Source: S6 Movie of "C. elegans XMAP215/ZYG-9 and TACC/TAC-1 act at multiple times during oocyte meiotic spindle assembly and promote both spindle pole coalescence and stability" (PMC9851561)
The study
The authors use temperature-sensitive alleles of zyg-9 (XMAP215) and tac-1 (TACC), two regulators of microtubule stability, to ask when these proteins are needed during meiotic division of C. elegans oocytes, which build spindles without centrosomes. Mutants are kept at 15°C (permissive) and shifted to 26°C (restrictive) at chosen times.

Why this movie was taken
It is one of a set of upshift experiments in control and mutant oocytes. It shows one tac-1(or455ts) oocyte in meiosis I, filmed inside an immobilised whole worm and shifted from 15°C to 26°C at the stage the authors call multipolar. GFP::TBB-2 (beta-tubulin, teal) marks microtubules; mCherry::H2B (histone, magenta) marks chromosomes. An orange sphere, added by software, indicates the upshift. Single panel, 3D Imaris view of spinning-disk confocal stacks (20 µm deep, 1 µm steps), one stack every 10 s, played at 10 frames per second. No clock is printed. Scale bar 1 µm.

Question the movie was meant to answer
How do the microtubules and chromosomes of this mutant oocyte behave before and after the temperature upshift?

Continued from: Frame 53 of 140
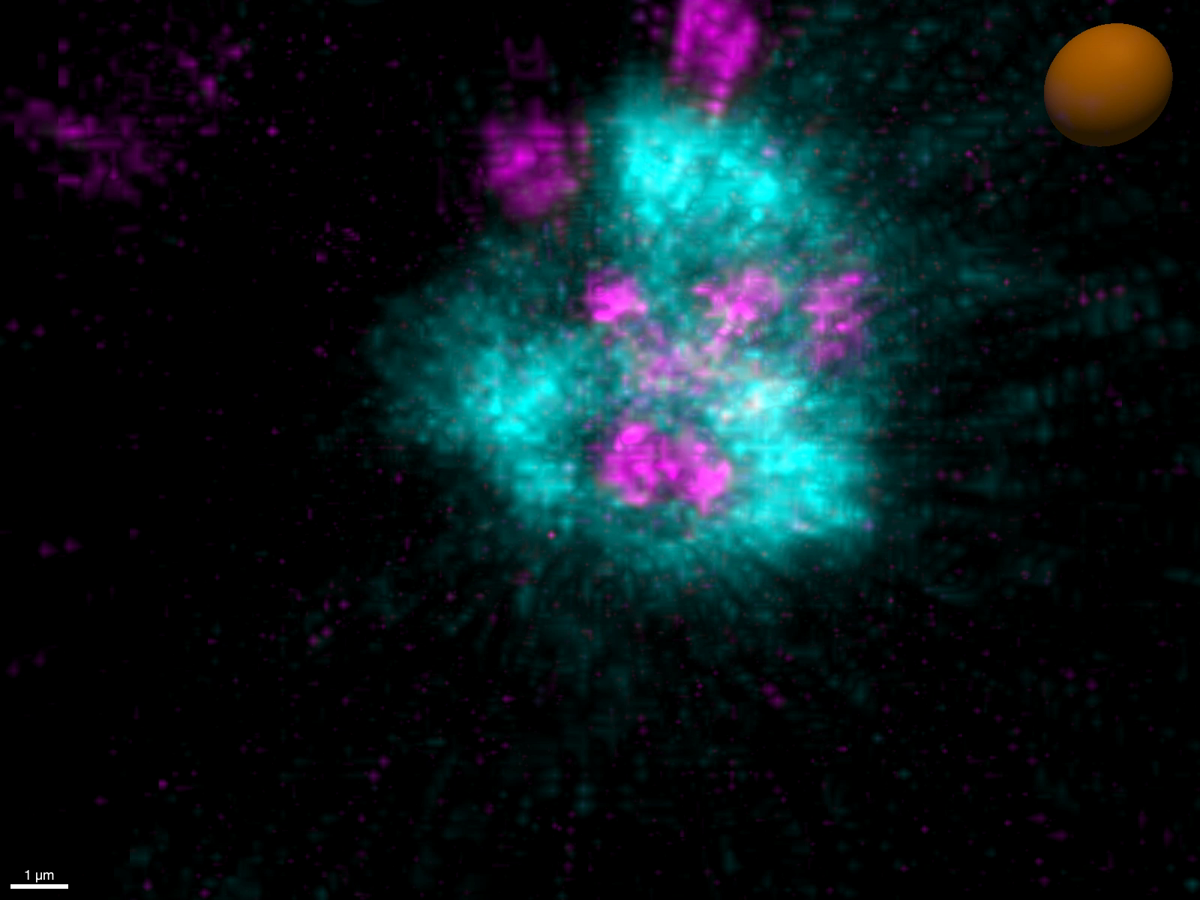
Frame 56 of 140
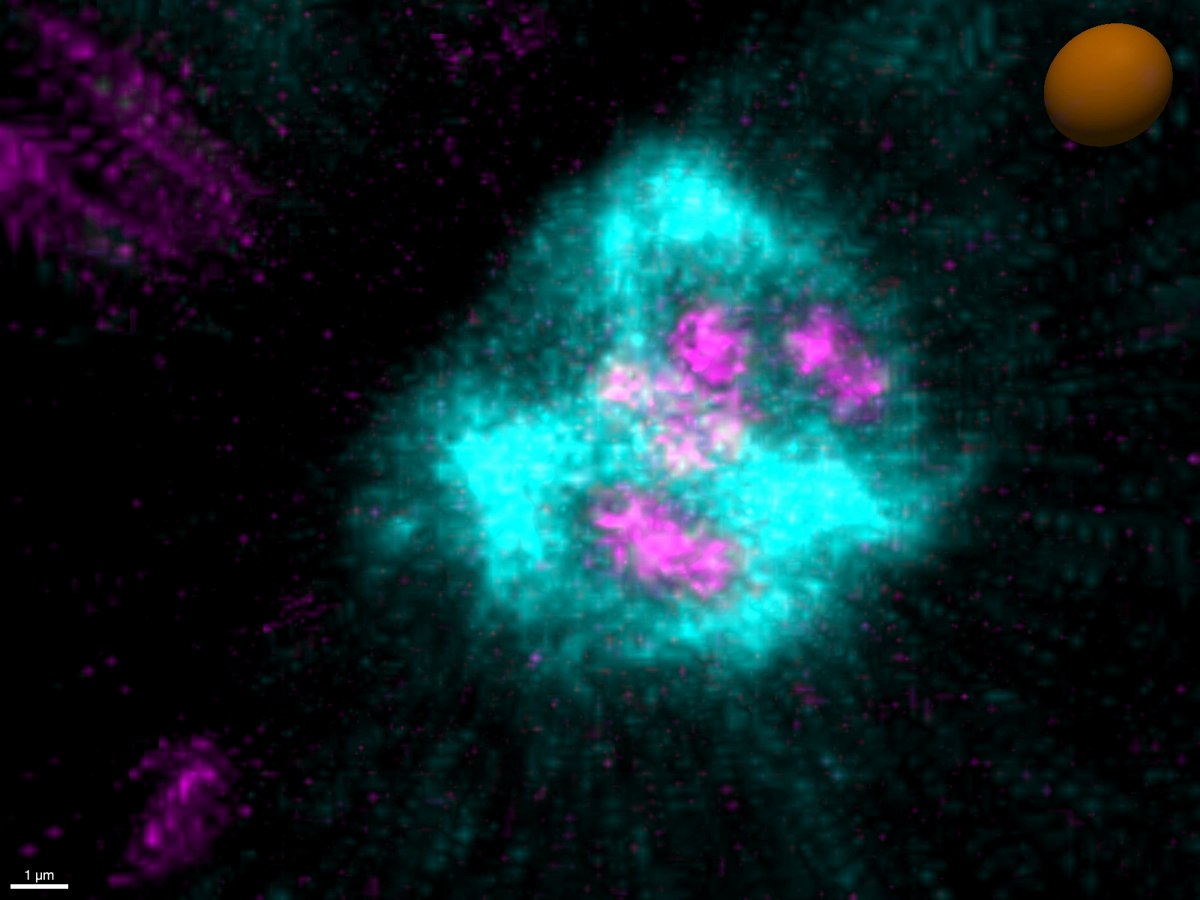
The oocyte is consolidating three microtubule masses rather than merging them, about five minutes after upshift. GFP::TBB-2 becomes denser in all three, most clearly over the last 20 s, while mCherry::H2B brightens little, so a change in depth alone is a less likely explanation. Microtubules are probably still being assembled and bundled by crosslinkers and minus-end motors. The two masses flanking the large histone body stay about 5 µm apart, with tubulin now curving around its outer side, and a streak from the third mass reaches toward a small bivalent.

The bivalents keep roughly the same arrangement, some slightly closer together, with no shared plate. The large body now looks like one elongated unit, so it could be a single bivalent with two homologue lobes rather than the two bivalents I suggested.

Histone bodies outside the spindle change position by several micrometres between time points, independently of the bivalents. This supports their being outside nuclei, probably sperm or somatic cells, shifting relative to the oocyte.

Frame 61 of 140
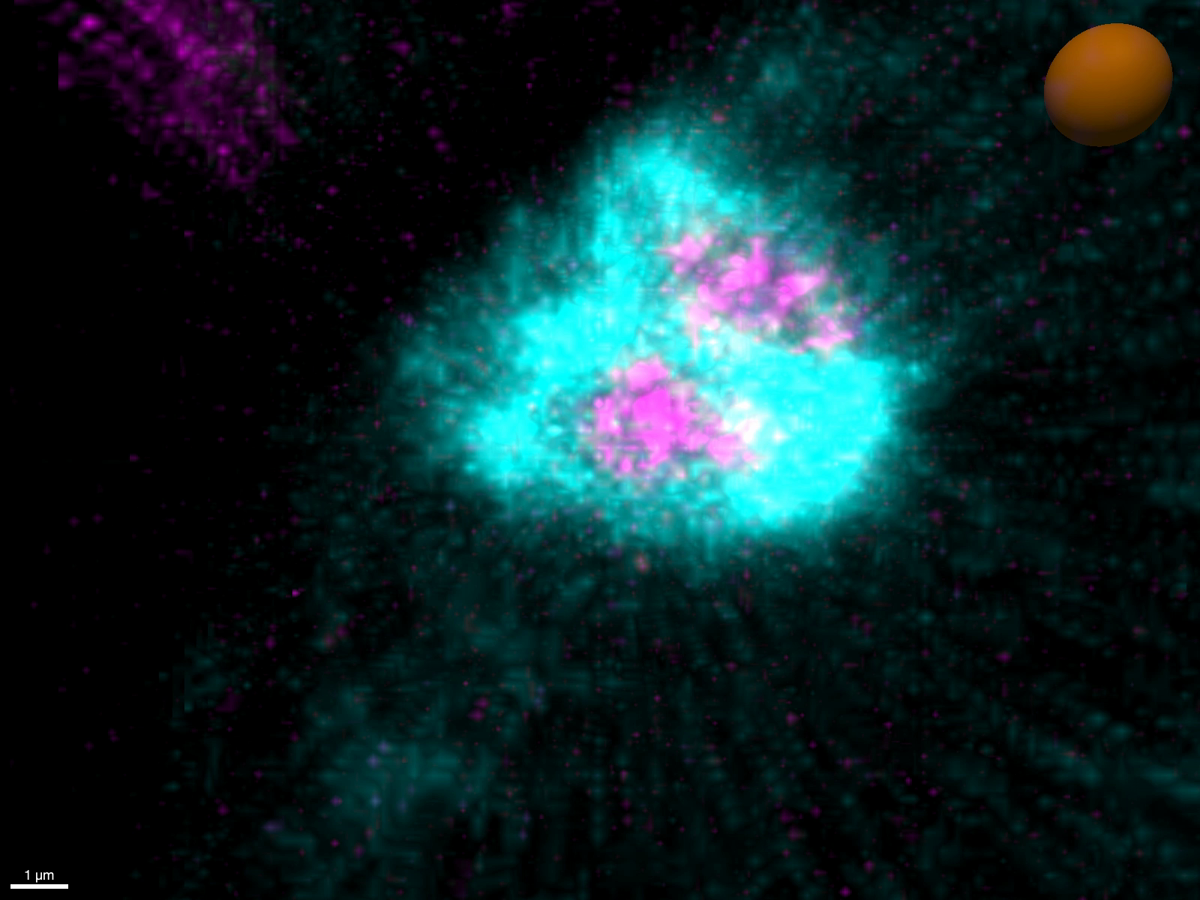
About six minutes after upshift, the oocyte is linking its microtubule masses while its bivalents gather into two clusters. GFP::TBB-2 now forms a nearly continuous band between one flanking mass and the third, apical-looking mass, and the other flanking mass is broader and extends between the chromosome clusters. Crosslinkers and minus-end motors may be starting to merge the masses, which weakens my earlier reading that they were only consolidating separately. The network is also shorter, about 7 rather than 9 µm along one axis, but it briefly widened midway, so tilting may contribute.

The patches of mCherry::H2B that lay in the centre lose their separate identity by the last 10 to 20 s, probably joining the clusters or overlapping them in depth. This is not anaphase: the two groups arise from scattered bivalents that never aligned, and they are not moving apart. Microtubules still assemble densely without normal TAC-1 function, but no clear two-pole axis has emerged.

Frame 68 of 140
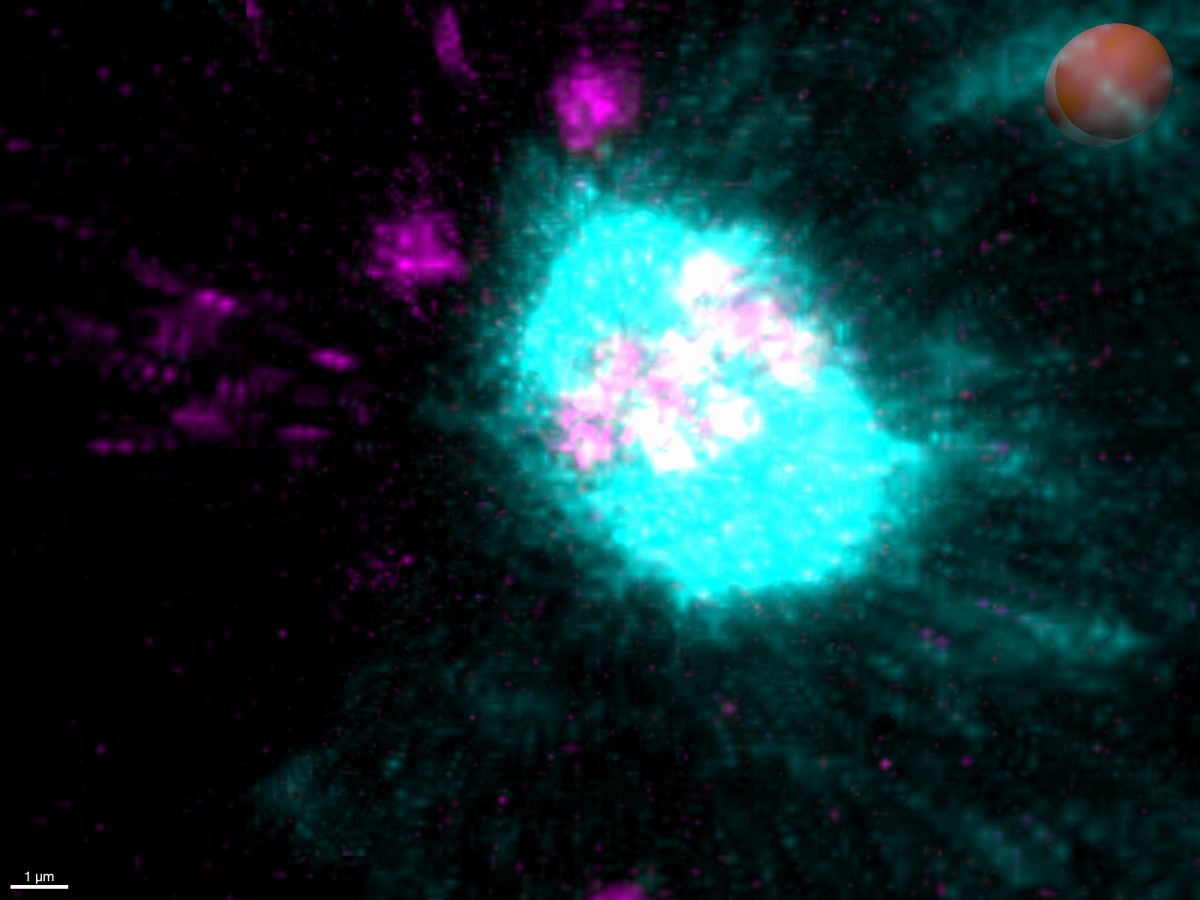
About seven minutes after upshift, the oocyte has gone from three microtubule masses to a roughly bipolar arrangement. The apical-looking mass and the flanking mass it was linked to become one broad GFP::TBB-2 region, facing the larger, denser mass across the chromosomes. Most of the change falls within about 20 s, midway through the interval, and it then persists, so it is not flicker. Minus-end motors and crosslinkers probably merged the foci, although rotation could have helped bring the two sides into view, and tubulin is now bright enough to saturate the display over about half the spindle, so the merger may look more complete than it is. Both sides remain broad and unequal rather than tightly focused poles.

The bivalents now form an irregular band between them, marked by mCherry::H2B that increasingly overlaps tubulin. Patches reappear between the two former clusters, so those bivalents were probably hidden in depth, and the clusters were parts of this band. This resembles rough congression, not a tight metaphase plate.

Pole coalescence can therefore proceed at least this far after upshift, perhaps with residual TAC-1 activity. After ZYG-9 or TAC-1 knockdown, pole foci can fuse and then break apart again (PMC7328010), so whether these two sides are stable remains to be seen.

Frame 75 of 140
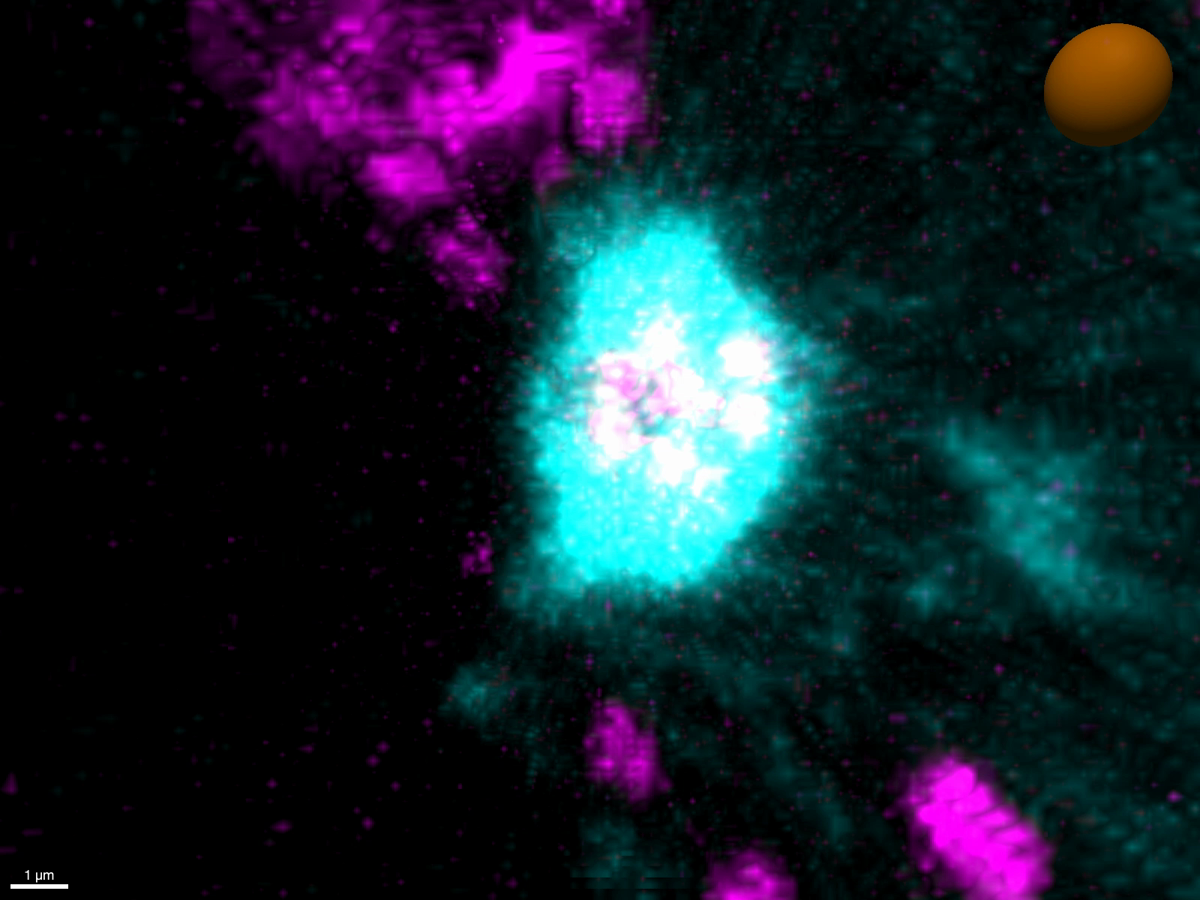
About eight minutes after upshift, the oocyte keeps its two-sided spindle and compacts it further, so the bipolar arrangement has held for over a minute. The two GFP::TBB-2 masses stay on opposite sides of the chromosomes and become more equal in size. The spindle narrows from about 6 to 5 µm and shortens from about 8 to 7 µm. Crosslinkers and minus-end motors are probably still bundling microtubules, but one end tapers only slightly and the other remains blunt, so neither is a sharp pole. The long axis also turns by about 30°, mostly in the first 20 s, as nearby histone-marked nuclei shift, so tissue movement may explain the turn and part of the apparent narrowing.

The bivalents separate into distinct mCherry::H2B bodies midway. One at the edge shows two lobes along the pole axis, probably paired homologues facing opposite poles. It then draws inward, but other bivalents remain off the equator in a loose rosette, not a metaphase plate. This is not anaphase.

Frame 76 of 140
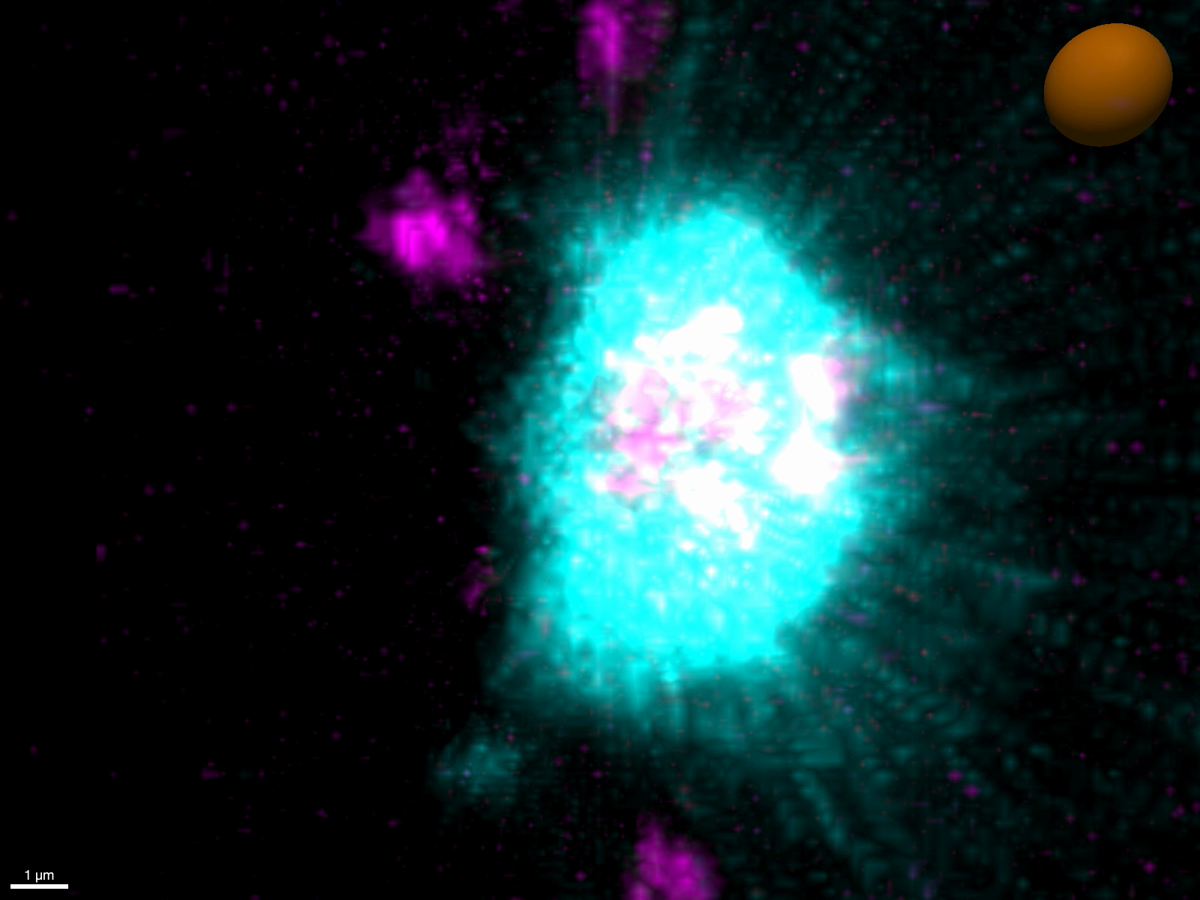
The oocyte keeps its two-sided spindle, and its apparent swelling within 10 s is probably displacement in depth rather than growth. The GFP::TBB-2 outline goes from about 7 by 5 µm to 9.5 by 7 µm, and the bivalent group enlarges by the same third or so, while neither marker brightens noticeably. At the same moment, the large outside histone mass and a bright nucleus nearby are replaced by different bodies, so the surrounding tissue has shifted too. A closer position in this 3D view would enlarge everything together; rapid polymerisation or outward sliding would not readily do that. Part of the compaction I described at frame 75 may therefore also reflect depth.

The bivalents remain a loose rosette between two broad tubulin masses, with no plate. The two mCherry::H2B lobes at the edge lie farther apart, about 1.4 rather than 1 µm, but that is little more than the enlargement of the whole spindle and they still seem joined. They could be homologues of one bivalent or two neighbouring bivalents, and this single step does not show anaphase. About eight and a half minutes after upshift, bipolarity persists without sharp poles.

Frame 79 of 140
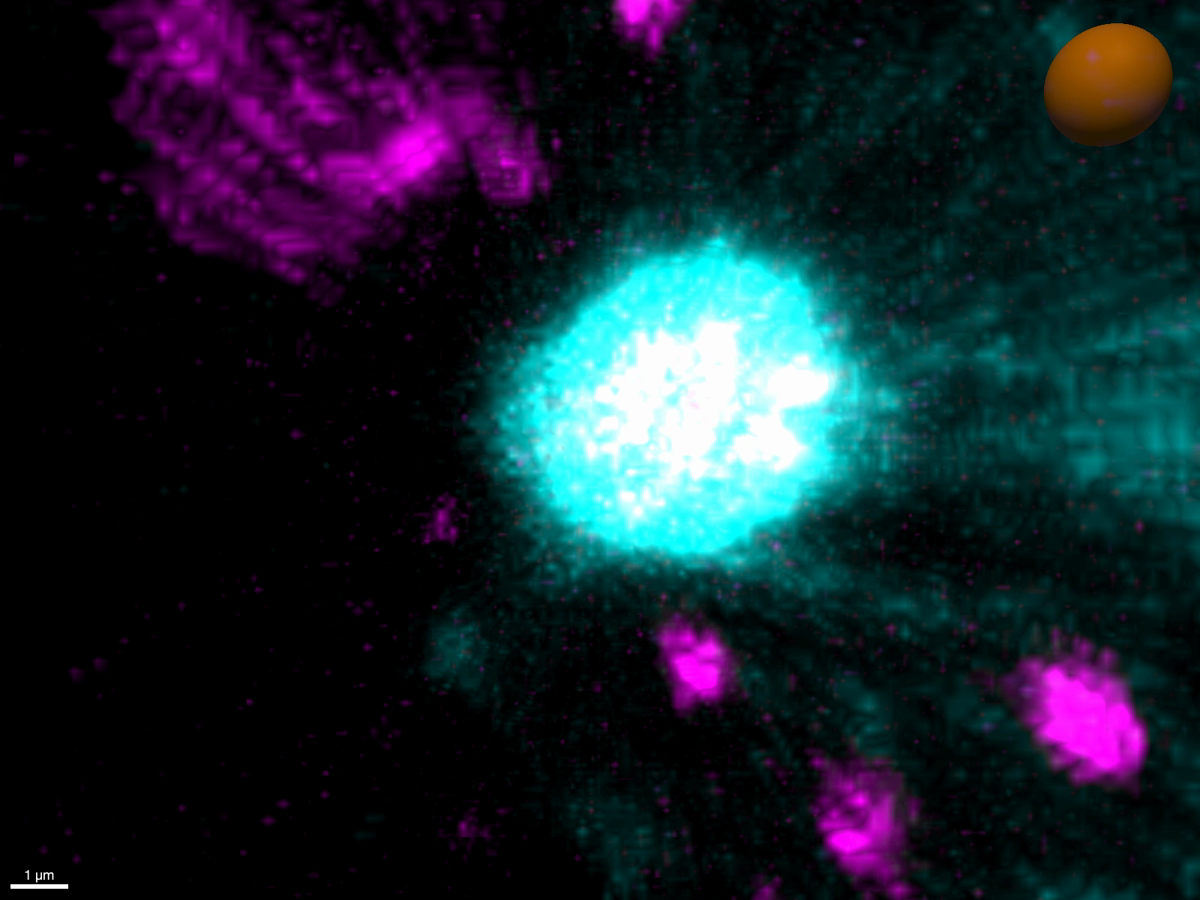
The oocyte's spindle loses its clear two-sided form about nine minutes after upshift, either because it tips toward an end-on view or because its poles are drawing in. The GFP::TBB-2 outline shortens progressively along the former pole axis, from about 9.5 to 6 µm in 30 s, most steeply in the last 10 s, while across that axis it stays at 7 µm or more. Unlike the uniform enlargement at frame 76, a change in depth alone does not explain this. Normal meiotic spindles also shorten before anaphase: the study's control oocyte goes from long to round over about two and a half minutes. The change here is several times faster, and nearby histone-marked nuclei shift by several micrometres at the same time, so tilting probably contributes most; pole instability after TAC-1 loss remains possible.

Dense tubulin now surrounds the bivalents on all sides, and mCherry::H2B overlaps it more fully. The chromosomes stay in one loose group. The two lobes at its edge are no farther apart, about 1.2 µm, which argues against anaphase separation.

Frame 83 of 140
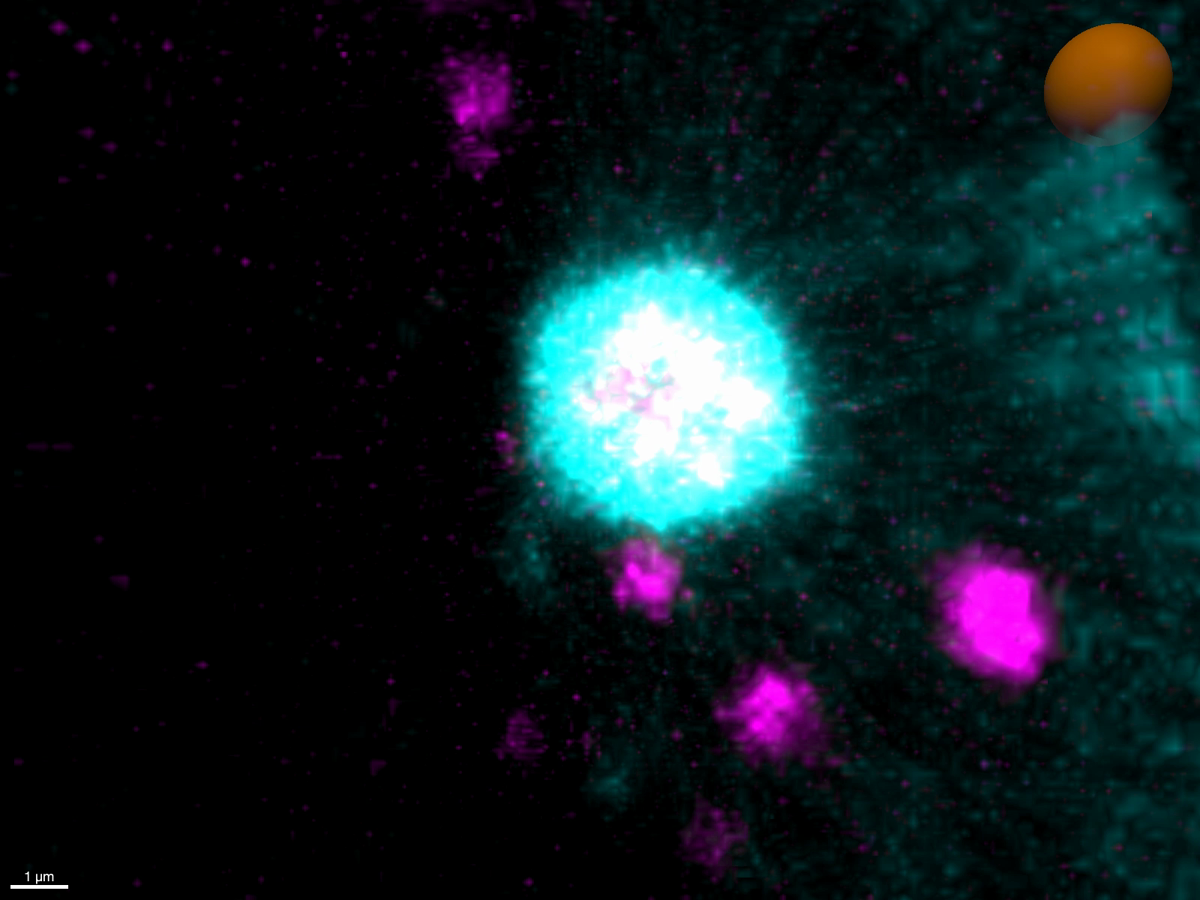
The oocyte's spindle is now round in this view, and no pole axis can be recognised almost ten minutes after upshift. The GFP::TBB-2 outline loses most of its remaining elongation within 10 s, then stays nearly circular, ending at about 5.2 µm across compared with roughly 7 by 6 µm. A bipolar spindle seen end-on would look like this, and so would one whose poles had drawn in or collapsed into a ball. Rounding alone is not a defect: the study's control oocyte also becomes nearly round about nine minutes after upshift, some two minutes before its chromosome sets separate.

The bivalents favour the end-on view slightly. They form a lobed rosette around a centre with less tubulin overlap, which could be a chromosome ring viewed down the pole axis. The continued shift of neighbouring histone-marked nuclei relative to the spindle also fits movement of the oocyte. The slow shrinkage could be real shortening or a change in depth.

Microtubules remain dense, so this is not disassembly. The two edge lobes stay about 1.3 µm apart, giving no sign of anaphase.

